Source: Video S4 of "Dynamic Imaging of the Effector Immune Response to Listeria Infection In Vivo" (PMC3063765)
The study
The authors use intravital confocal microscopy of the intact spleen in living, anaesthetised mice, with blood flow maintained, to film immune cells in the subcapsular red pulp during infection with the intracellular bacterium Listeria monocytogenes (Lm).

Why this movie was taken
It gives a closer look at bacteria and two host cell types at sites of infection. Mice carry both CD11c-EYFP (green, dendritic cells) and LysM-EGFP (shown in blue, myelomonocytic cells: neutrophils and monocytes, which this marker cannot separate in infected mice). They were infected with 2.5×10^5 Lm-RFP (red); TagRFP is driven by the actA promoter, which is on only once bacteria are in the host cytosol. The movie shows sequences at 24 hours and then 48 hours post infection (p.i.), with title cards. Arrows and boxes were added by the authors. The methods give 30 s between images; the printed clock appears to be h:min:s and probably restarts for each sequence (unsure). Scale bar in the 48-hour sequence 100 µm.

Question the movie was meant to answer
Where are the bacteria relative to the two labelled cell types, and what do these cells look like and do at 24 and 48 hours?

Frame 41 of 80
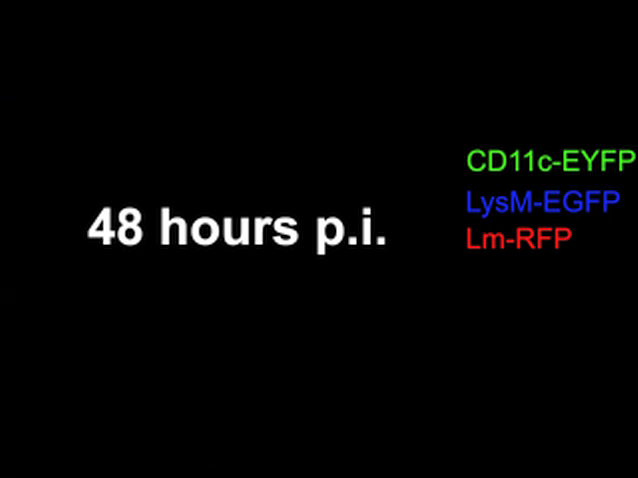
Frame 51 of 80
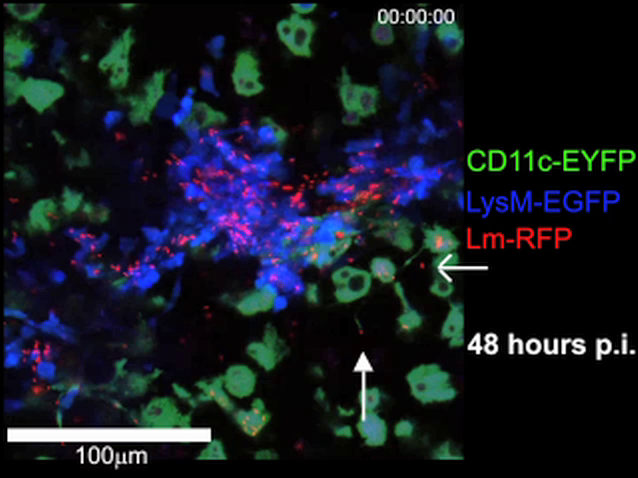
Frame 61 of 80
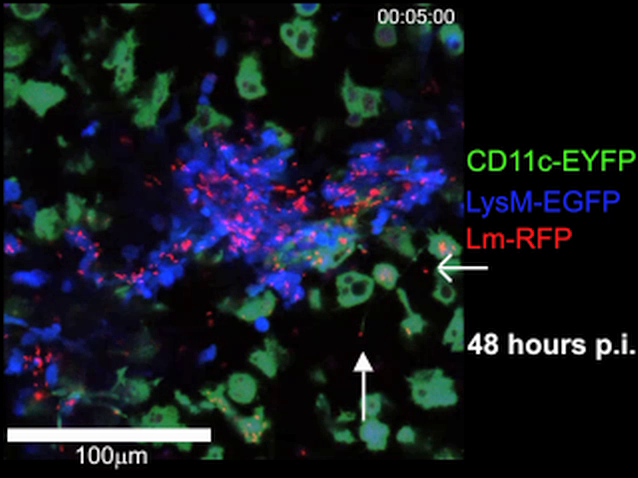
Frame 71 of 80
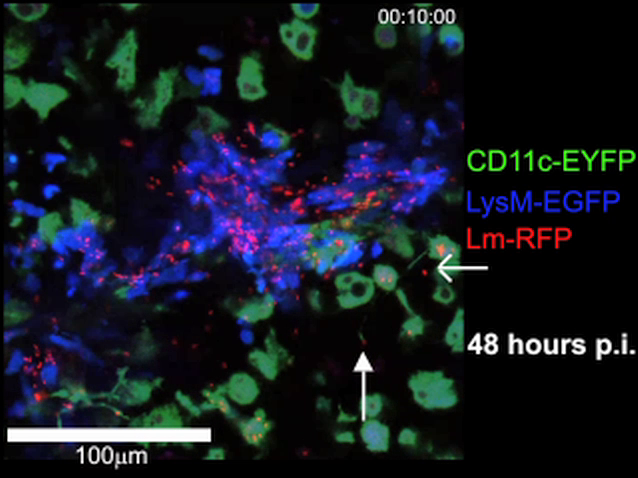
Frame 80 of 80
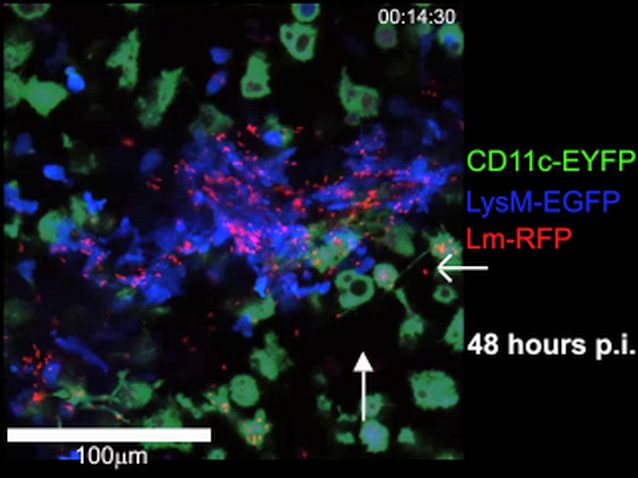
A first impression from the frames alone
Successive beads travel in one direction along a thin CD11c thread that nearly bridges two infected cells. Seen (notes): three beads follow the same path toward the spiky CD11c cell at a few micrometres per minute. The thread persists and spans about 25 µm at the end, and no Lm-RFP is resolved in the beads. Inference: repeated transport in one direction suggests organised retrieval of membrane or cargo, not a passive retraction fibre. Because the reporter marks only actA-expressing bacteria, the beads could carry antigen, vesicles or reporter-dark bacteria. A link between infected antigen-presenting cells in living spleen could matter for spread or antigen sharing.

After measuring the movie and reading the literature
Beads run one way along an immune-cell thread
In the spleen of one living, infected mouse, three of three bright spots followed along a single thin thread moved toward the same immune cell at about 4 to 6 micrometres a minute, but the film does not show what they are or whether the thread joins that cell to its neighbour.

At 48 hours after infection, a thin CD11c-EYFP thread runs from a spiky bacteria-bearing cell toward a rounded one. The authors mark it as a nanotube connection. The passages I read do not say that it carries moving spots. After removing drift and straightening the thread, three bright spots travel along it in succession, three of three toward the spiky cell. They cover 9, 15 and 12 µm at about 6.5, 3.9 and 3.9 µm/min.

Pooled, the direction is better than chance: 17 forward steps against one backward, shuffle p = 0.002, while a free bacterium beside the thread stays still. Taken alone, only the second event is significant (p = 0.037; the others 0.137 and 0.120), though leaving out any one keeps the sign. This is one thread in one movie, and three events are too few for a sign test (p = 0.25).

The bright spots have the colour of CD11c cytoplasm and no red excess, so labelled bacteria are unlikely cargo; unlabelled contents are untested. Beads 1 and 2 are compact. Bead 3 is only 1.0-1.6 times as bright as the thread ahead of it. In the early frames of each pass no thread is detected behind the bead; it appears behind only later. Some of the motion could therefore be a retracting end, or an in-focus stretch receding, rather than a bead sliding on a standing thread.

The first reader's observation holds; its interpretation holds in part. One-way motion does argue against an inert fibre, but not for organised retrieval or exchange. Filopodia carry material to their own cell body by actin retrograde flow at 1-5 µm/min, with virus particles at about 2 µm/min, and they coil, buckle and drag attached beads inward. A long filopodium of the spiky cell would explain direction, approximate speed and colour without a bridge; I put that at about 60%. Bead 1 is faster than the usual range.

The bridge is unproven. The stretch near the rounded cell is often unresolved and none of three beads is seen leaving that cell. In two late frames a faint line continues beyond it, but another frame disagreed and a second test did not confirm it.

Four other movies could not test repetition. Figure S4, the matching still, could not be opened. Faster imaging in depth with an actin or membrane marker, and bleaching of the thread, would decide. What remains new is modest: one thread with one-way traffic in a living infected spleen, of a kind known from culture.

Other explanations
1. Focal crossing or the receding edge of an in-focus segment of a waving or tilting fibre (about 22%). For: bead 3 is 1.0-1.6 times the thread ahead, with nothing detected behind in frames 70-72 and 7 units in 73; beads 1 and 2 also have no signal behind in their first frames; the thread fades in frames 56-60. Against: bead 1 is 3.5-3.8 times the thread ahead at first; compact bead 2 keeps its course for nine frames; no reverse pass in three.
2. Cargo transfer from the round to the spiky cell through an open nanotube (about 12%). For: direction fits; the authors call it a nanotube connection. Against: 0 of 3 beads is seen leaving the round cell (first positions 5-10 µm along the line); the nearest few µm of thread are poorly resolved. In 2 frames (77, 79) the thread's extrapolation meets a faint ridge beyond the round cell at a similar slope, as if it passes by; in frame 59 the two lines did not match (277.9 against 286.5), most frames gave no usable ridge, and a second test did not confirm it.
3. Reporter-dark bacteria in the beads (about 4%). Not excluded, because the reporter needs actA expression; no evidence for it.
4. Drift, splice or compression artefact (about 2%). No repeated frames; the stationary dot stays fixed.

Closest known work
Nearest: PMC2518865 (opened in part). Virus particles move toward the cell body on filopodia and retraction fibres at 2.2±0.8 µm/min with actin retrograde flow of 1-5 µm/min. Same: one-way motion, similar speed. Left as new: host-coloured spots rather than labelled virus, on one thread in living infected spleen.
PMC3063765 (opened in part, source): reports the thread as a possible nanotube; no moving beads in the passages read.
PMC8960877 (opened in part): filopodia twist, buckle and coil; attached beads move to the cell body at 150±131 nm/s. Differs: cultured cells with actin labels.
PMC10585809 (opened in part): macrophage nanotube-like filopodia with tip vesicles of 500-1500 nm and nanotubular transport (abstract). Differs: RAW264.7 culture and renal inflammation.
PMC3004962 (opened in part): Ehrlichia carried through macrophage filopodia in culture.
PMC9314668 (opened in part): TNT review, noting the difficulty of moving from in vitro to in vivo.
PMC13578765 (abstract only): mitochondrial exchange by TNT-like connections in glioblastoma, including between tumour cells in vivo.

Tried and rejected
One long thread joining the authors' "nanotube" and "listeriopod" under the round cell: roughly collinear in frames 77 and 79, not in frame 59, mostly no ridge, not confirmed by a second test; left as a lead. No beads resolved in the listeriopod or below the round cell. Thin-thread comparison across movies failed on false hits. Drift and repeated frames rejected as causes. Lm-RFP excess in bright beads not found. My earlier statement that the thread generally persists behind the beads was narrowed to the later frames of each pass.

